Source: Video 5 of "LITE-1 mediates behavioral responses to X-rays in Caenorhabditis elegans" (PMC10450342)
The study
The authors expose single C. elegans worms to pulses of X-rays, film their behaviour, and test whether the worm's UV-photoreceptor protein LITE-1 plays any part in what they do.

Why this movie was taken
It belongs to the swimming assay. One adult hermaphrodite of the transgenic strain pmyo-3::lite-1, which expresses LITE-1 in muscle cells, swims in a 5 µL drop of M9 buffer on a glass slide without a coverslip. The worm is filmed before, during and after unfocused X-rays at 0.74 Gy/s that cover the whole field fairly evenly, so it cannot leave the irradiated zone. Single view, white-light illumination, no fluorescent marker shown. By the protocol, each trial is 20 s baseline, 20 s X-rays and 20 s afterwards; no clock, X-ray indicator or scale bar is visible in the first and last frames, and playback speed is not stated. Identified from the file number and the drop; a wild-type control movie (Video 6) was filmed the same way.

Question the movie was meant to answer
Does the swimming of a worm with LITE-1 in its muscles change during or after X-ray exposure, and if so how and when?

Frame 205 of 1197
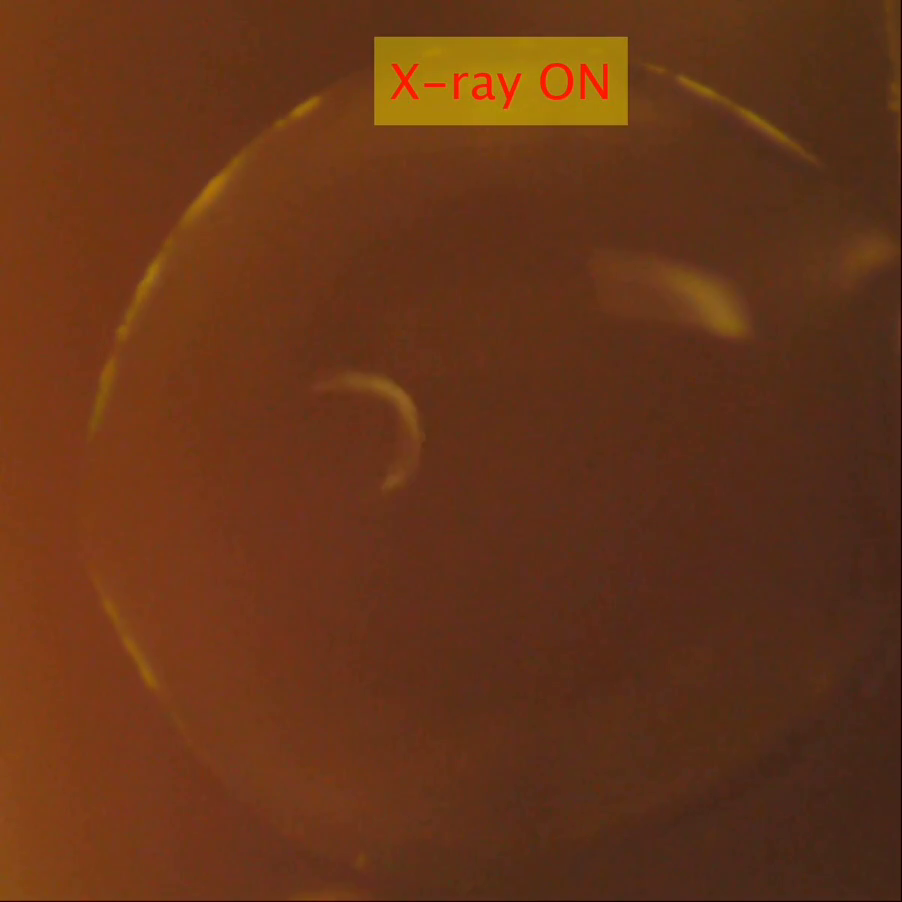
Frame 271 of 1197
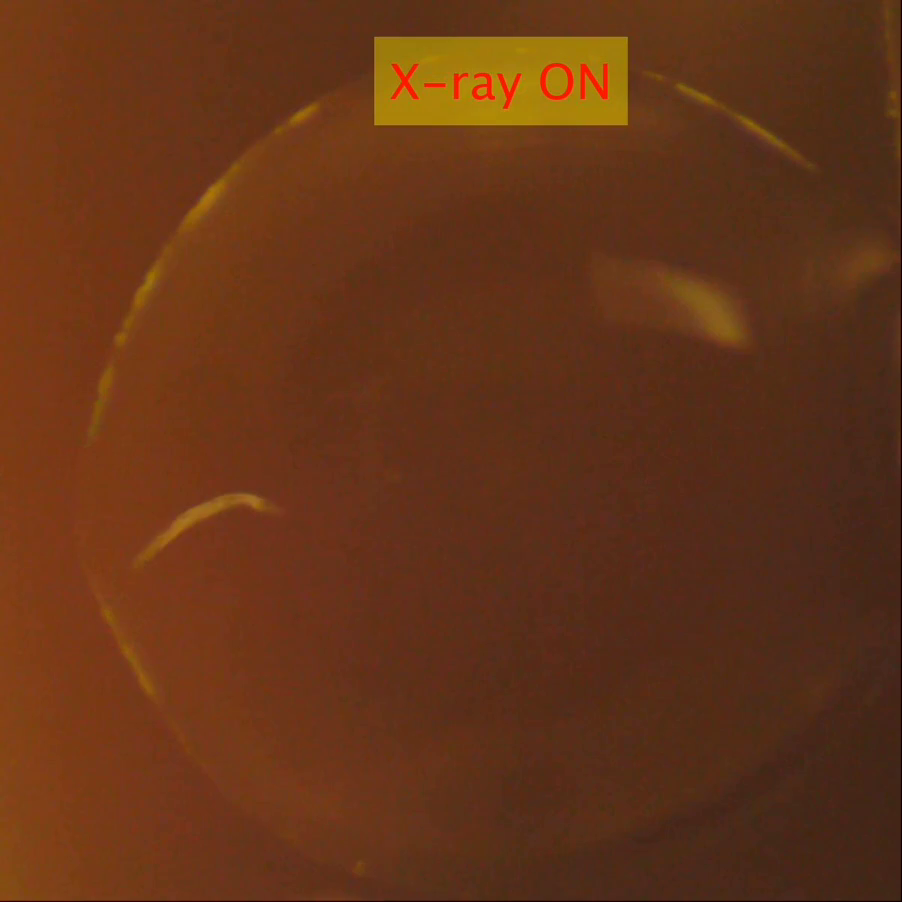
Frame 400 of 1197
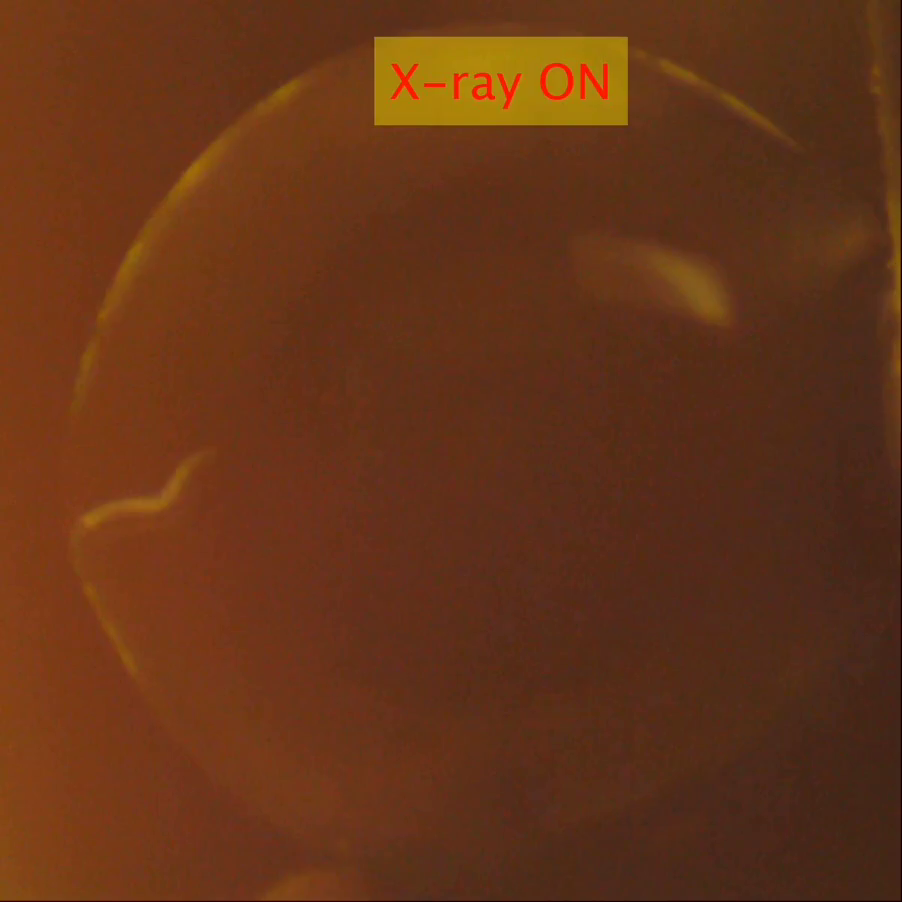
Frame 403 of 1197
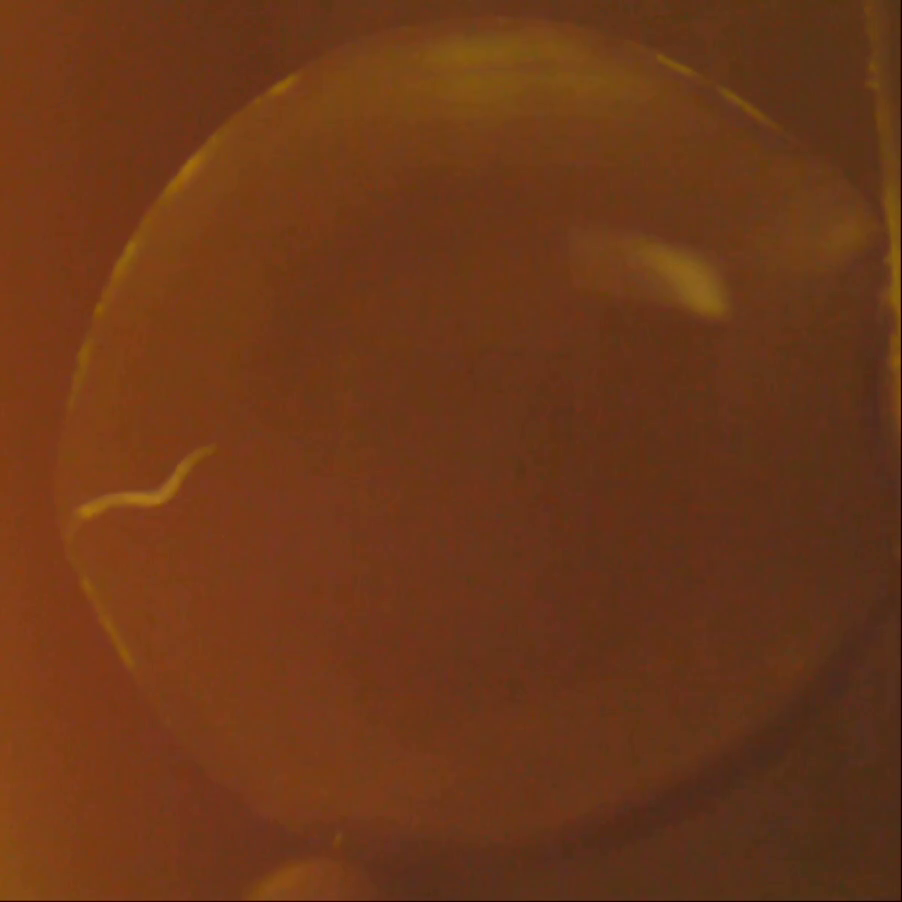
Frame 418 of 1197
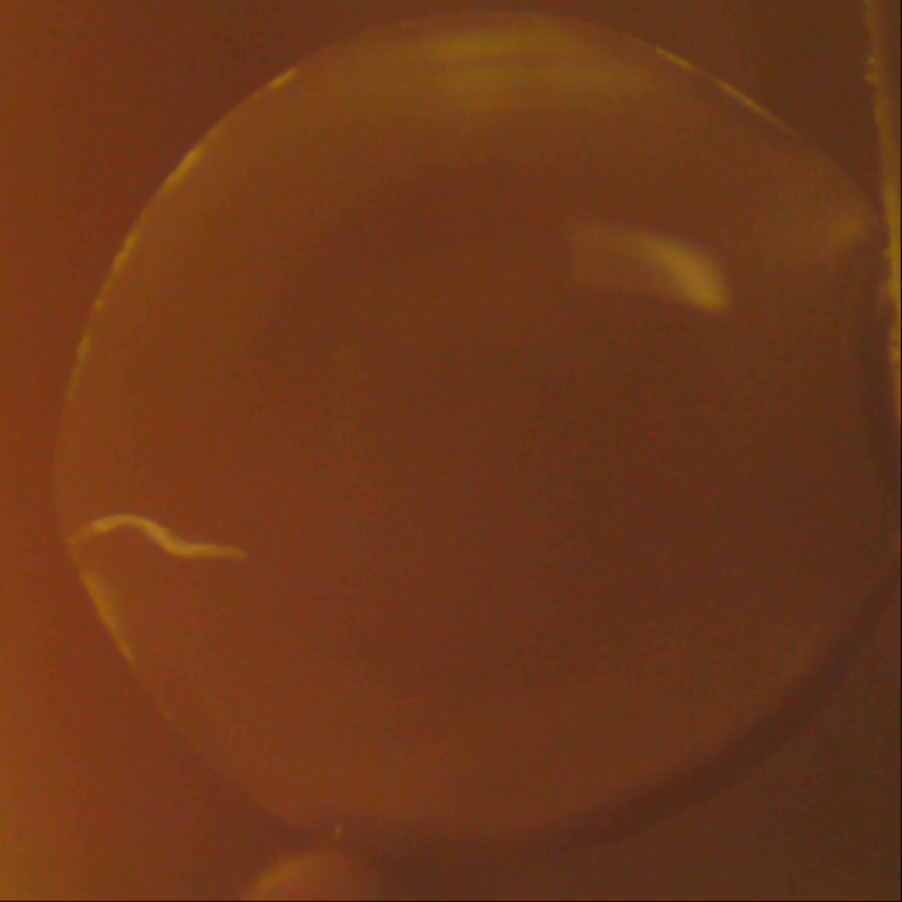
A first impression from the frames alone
X-rays turn swimming into a short, stiff, nearly motionless posture, so the muscle contracts and does not go limp. Seen: the worm thrashes early under the X-ray label, holds stiff arcs by about frame 271, then lies as a short, slightly kinked rod at 342 and 376. The notes put trunk length at a quarter to a third below baseline and outline change at 0.09 against 0.73 in baseline. Established: light or chemical activation of LITE-1 in this muscle contracts it. Inference: dorsal and ventral muscle contract together, because loss of motor drive alone would stop the worm without shortening it. Slowing began before rim contact, and the wild-type worm kept thrashing.

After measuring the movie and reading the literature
X-rays freeze a worm with LITE-1 muscle
In one swimming worm with the light-sensing protein LITE-1 in its muscles, X-rays stopped the thrashing and made the body look 16-20% shorter for a while, which fits the muscle contraction and paralysis that the authors already describe, although the swimming movie alone cannot tell true shortening from folding or tilt.

A swimming worm bends because muscles on its two sides take turns. If X-rays switch on LITE-1 in all of them, they should tighten together, and the worm should freeze, shorten and thicken. The first reader saw this in Video 5. The freeze is real in this one worm and the proposed cause is probably right, but the shortening is overstated and does not last.

No calcium signal, side view or non-functional LITE-1 control exists here, so the cause is inferred. X-rays run from frame 201 to 402, with magnification unchanged. The worm thrashes for about 3 s, then stops reversing its bends from frame 231 while free in the drop. At frames 321-380, 97% of frames are nearly still; in the wild-type pulse, 1% are. Neither the rim nor X-rays in general explain the arrest.

Length falls from about 194 to 157 px, 16-20% at four thresholds, not a quarter to a third. It moves in jumps: 174 to 157 px as the front end reaches the rim, and 169 to 204 px at frames 385-393, X-rays still on, as a kinked, curled tail unfolds. By frame 387 the worm is not a short rod. Wild-type apparent length varies too, by enough to cover the fall before the rim. Width could have told contraction from folding, but it changed 3.1% where contraction predicts 3.8-9.9%, depending on blur. That test is inconclusive. I infer a mixture.

Video 7, one worm of the same strain on flat agar, is the better witness. It shortens from 251 to 207 px, its egg-free front widens from 20.8 to 24.6 px, and eggs come out. Two measurements there are less tidy: the band at 30-45% of length had not widened when length was already down 12%, and mask area fell about 7%. The head bend also deepens. So contraction is supported, but equal contraction of both sides is not shown.

None of this is new. This movie's own legend says 'muscle contraction and paralysis', the text attributes it to calcium influx, and Fig. 5D plots the loss of bends in 12 worms. The two rig figures add no data. The nearest other paper reports paralysis, about 14.8% shortening and egg ejection in LITE-1-muscle worms given diacetyl; the same transgene served a light-induced paralysis screen.

What is left is a return to full length during the pulse without swimming, in one worm, most simply an unfolding body. The finding is ordinary and already explained.

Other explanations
1. Foreshortening alone, limp worm. For: steps at rim arrival and tail unfolding; notch and curled tail at 363-383. Width at re-extension fell only 3.1%, but constant volume predicts 3.8-9.9% depending on blur, so width does not decide. Against: Video 7 shortens and its anterior widens without a drop. About 7% as a full account; likely contributes.
2. Rim pinning. Against: slowing precedes contact, and the worm left the same rim at baseline (supplied montage). May add to stillness at 320-380. Under 5% as sole cause.
3. Loss of motor drive without contraction. Against: Video 7 shortening and eggs. About 3%.
4. General X-ray effect or heat. Against: wild type unaffected, 1 of 1 movie and N=12 per group in Fig. 5. Under 3%.
5. Scale or splice artefact. Scale constant; the image shift is at 201 and 402, not at the length steps. Excluded.
6. Contraction wanes during the pulse, giving the rise at 385-393. For: width cannot exclude it. Against: the rise takes under 1 s as a visible fold opens, and Video 7 stays short after X-rays end. About 15%.

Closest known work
PMC10450342 (source, opened): same worm and same claim of contraction and paralysis; no length measured.
PMC13419714 (nearest other paper, opened): worms with LITE-1 in muscle given diacetyl in liquid are paralysed, shorten by about 14.8% and eject eggs, also in lite-1(ce314); it cites Edwards 2008 for blue-light shortening. Same response and similar size; different trigger.
PMC7755287 (opened): same xuIs98 transgene, light-induced contraction and paralysis in liquid used for a screen; no X-rays.
PMC4731793, PMC9315411 (abstracts only): body size or length as an optogenetic readout; other actuators.
Left as new: only a length number for X-rays in one swimmer and one crawler, and an unexplained return to full length during the pulse.

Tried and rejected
Scale change: 1.001. Duplicate frames: only the first frame flagged, by construction. First segmentation run gave no output and was replaced. Motion blur corrupts length, so sharp frames were used. Threshold dependence: fall of 16-20% at all four thresholds. Rim hiding: trunk and near-rim baseline argue against. Width as proof of foreshortening: I first read it as favouring tilt, but with the blur bound it is inconclusive. Video 7 mid-body width: later values may include eggs. Edwards 2008 and Gong 2016 were searched for and not returned.

